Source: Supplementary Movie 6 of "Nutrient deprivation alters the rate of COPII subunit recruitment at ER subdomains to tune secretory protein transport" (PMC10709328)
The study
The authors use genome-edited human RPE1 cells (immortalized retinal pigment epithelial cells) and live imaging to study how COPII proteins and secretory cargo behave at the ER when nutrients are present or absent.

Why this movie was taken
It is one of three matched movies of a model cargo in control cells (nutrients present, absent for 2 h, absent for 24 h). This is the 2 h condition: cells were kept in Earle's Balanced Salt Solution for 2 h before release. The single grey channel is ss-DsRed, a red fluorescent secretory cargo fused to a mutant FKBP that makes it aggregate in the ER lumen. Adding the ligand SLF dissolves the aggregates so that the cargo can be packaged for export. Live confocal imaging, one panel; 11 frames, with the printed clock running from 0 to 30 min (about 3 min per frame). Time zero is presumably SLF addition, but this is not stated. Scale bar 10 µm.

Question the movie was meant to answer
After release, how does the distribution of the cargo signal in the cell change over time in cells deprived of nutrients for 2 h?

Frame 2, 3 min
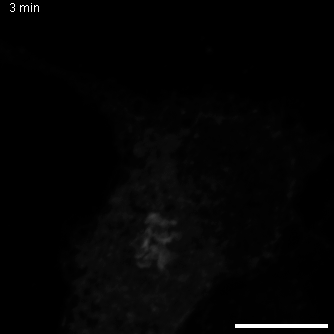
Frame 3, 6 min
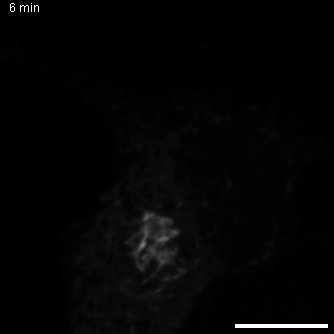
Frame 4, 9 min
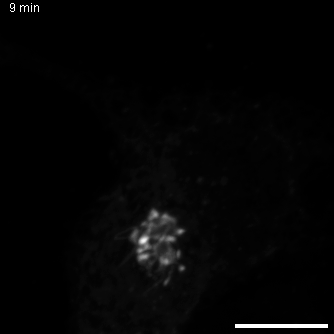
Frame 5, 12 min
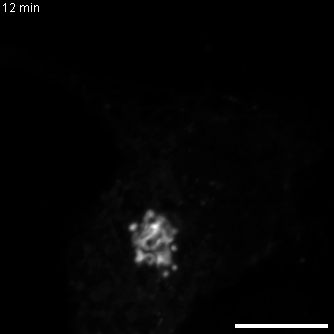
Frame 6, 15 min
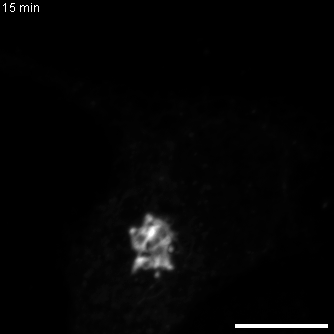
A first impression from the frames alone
The Golgi fills for 30 min without peaking or visibly emptying. The frames show Golgi signal rising in every interval, with gains shrinking from a doubling (3-6 min) to about 5% (24-30 min). Half of the final level is reached only at about 11 min. The curve looks like one ER pool draining into a Golgi with little net exit. In the matched movies described in the summary, the fed cell peaks and then loses most of its gain, and the 24 h-starved cell is emptying by 30 min, so acute starvation would be the slowest condition and prolonged starvation a partial recovery. Inference: entry is slow from the start, and post-Golgi exit may be held back as well. Earlier work in HeLa cells supports slower ER export after short starvation, but this movie reports no mechanism.

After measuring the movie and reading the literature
Starved cell's Golgi fills slowly, no visible emptying
In the one cell filmed after two hours of starvation, released cargo keeps building up in the Golgi for 30 minutes; the source paper already plots this slow filling, and whether exit from the Golgi is slowed as well remains unproved.

The decisive tests of Golgi exit cannot be run here: there is one 2 h-starved cell without Sec23b, filmed for 30 min. The claim is kept to what that cell shows.

Secretory proteins leave the ER in COPII carriers, cross the Golgi and move on to the cell surface. After a synchronised release, Golgi signal should rise as cargo arrives and fall as it departs. In the starved cell it rises in 10 of 10 intervals, is half-filled at 11.1 min and still gains 4.4% in the last step. Mask, background, display gamma and saturation do not explain this. The first reader was right, except that the last 6 min add about 11%, not 5%. The same measurement finds a peak and a fall in 3 of 3 other movies, including a 2 h-starved cell given extra Sec23b, which peaks at 9 min and drops to 0.20.

Most of this is published. Fig. 4a shows this very cell and Fig. 4b the 20-cell curve climbing to 36 min, with half-times of 7.0 (2 h), 4.2 (fed) and 4.0 min (24 h). The authors blame slow inner-coat recruitment at the ER, supported by Sec23a and ERGIC-53 imaging and Sec23b rescue. Starvation in the same salt solution was known to hold cargo at ER exit sites in HeLa cells. A partial recovery at 24 h is not borne out by their averages.

Their curves stop at each maximum, and Supplementary Fig. 3 ends at 18 min, so exit is left out. I asked whether late arrival is enough. Using each cell's own ER loss as input, an 8-stage model prefers a Golgi stay of 40 min or longer in 54 of 54 analysis variants of the starved cell, and in none for the other three cells; a 1-stage model separates them less cleanly. Yet a stay of 25 min, near the best fits for fed and 24 h cells, predicts a fall of only 1-8% by 30 min. Failing to see a fall is therefore weak evidence.

Other results count against held-back exit. Tubules leave the ribbon at 15-18 and 24-30 min. The starved cell with Sec23b empties. Puncta counts do not track emptying in that cell. Total signal is not conserved, and the model fits the fed cell poorly. Cargo load, stage temperature and SLF time are unknown. A known route exists, SAC1 moving to the trans-Golgi in starvation, but nothing here tests it.

Verdict: a real observation, already in the paper as slow filling. Slow entry is supported; slower exit is possible in this cell, and starvation as its cause is untested.

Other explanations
1. Slow entry, normal exit, film too short: about 55%. For: Movie 8 empties although starved; 25 min residence predicts almost no fall by 30 min. Against: fit prefers 40 min or more in every variant; Golgi gain tracks ER loss with no late shortfall.
2. Slow entry plus exit slowed by starvation: about 22%. For: the same fit; puncta outside the Golgi fall 73 to 37 here but rise as the Golgi empties in fed (60 to 149) and 24 h (82 to 169) cells. Against: Movie 8's puncta also fall (156 to 22) while it empties, so the count is a poor marker; n = 1.
3. Slow entry plus exit slowed for another reason (cargo load, cool stage, cell variation): about 18%. Display scaling differs between movies, so load cannot be compared; no stage temperature found in Methods.
4. SLF timing: about 3%. Time zero is not stated; Movie 8 already has 16% at time 0. A Golgi is visible by 3 min in 4 of 4 movies, so an offset of a few minutes cannot delay the peak by more than 12 min.
5. Saturation, focus, bleaching, display: under 3%.
The first reader's 'prolonged starvation is a partial recovery' rests on one cell and is contradicted by the authors' averages: 4.0 min (24 h) vs 4.2 (fed).

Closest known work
Nearest: PMC10709328 (source, opened): same cell, same slow rise, 20-cell average; attributes it to ER export and does not measure exit. Left over as new: only an unproved hint of longer Golgi residence in 1 cell.
PMC5424413 (opened): HeLa, EBSS 1-2 h; VSVG held at ER exit sites at 60 min when fed cells have it at the plasma membrane; ULK1 phosphorylates Sec23A. Same: slow ER export in acute starvation. Differs: fixed cells, cargo held at exit sites, not the Golgi.
PMC3731292 (opened): states, citing earlier work, that in starvation and quiescence SAC1 gathers at the TGN, lowers Golgi PI4P and slows anterograde traffic. Same: a known way to slow Golgi exit in starvation. Differs: mainly serum starvation, no cargo wave.
PMC8130434 (opened): RUSH VSVG with an mTOR inhibitor, no effect in early-passage HeLa; not EBSS. It cites another study finding no effect of amino acid starvation on VSVG, which goes against a general slowing.
PMC9861033, PMC6374470, PMC4442004 (abstracts only): Golgi exit kinetics; KDEL-receptor signalling linking cargo arrival to Golgi traffic.

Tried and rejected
Closed mass balance: fails, total signal rises 1.8-fold. Golgi-only fit with free entry and exit: degenerate, residence 20-60 min fits equally well (rmse about 0.014-0.02) by changing ER half-time, so the ER curve was used as input. ER-driven fit: poor for the fed cell (best rmse 0.092; ER dim and clipped to zero), and non-Golgi signal in the 24 h cell rises late because of carriers, so its ratio is not interpretable. 30-min drop as a test of exit: little power at 25 min residence (predicted 0.92-0.99). Puncta count as exit marker: contradicted by Movie 8. Absolute brightness between movies: separate display scaling. The tests that would settle exit (longer film, more 2 h cells, secreted cargo, exit from a filled Golgi) cannot be run on these files.

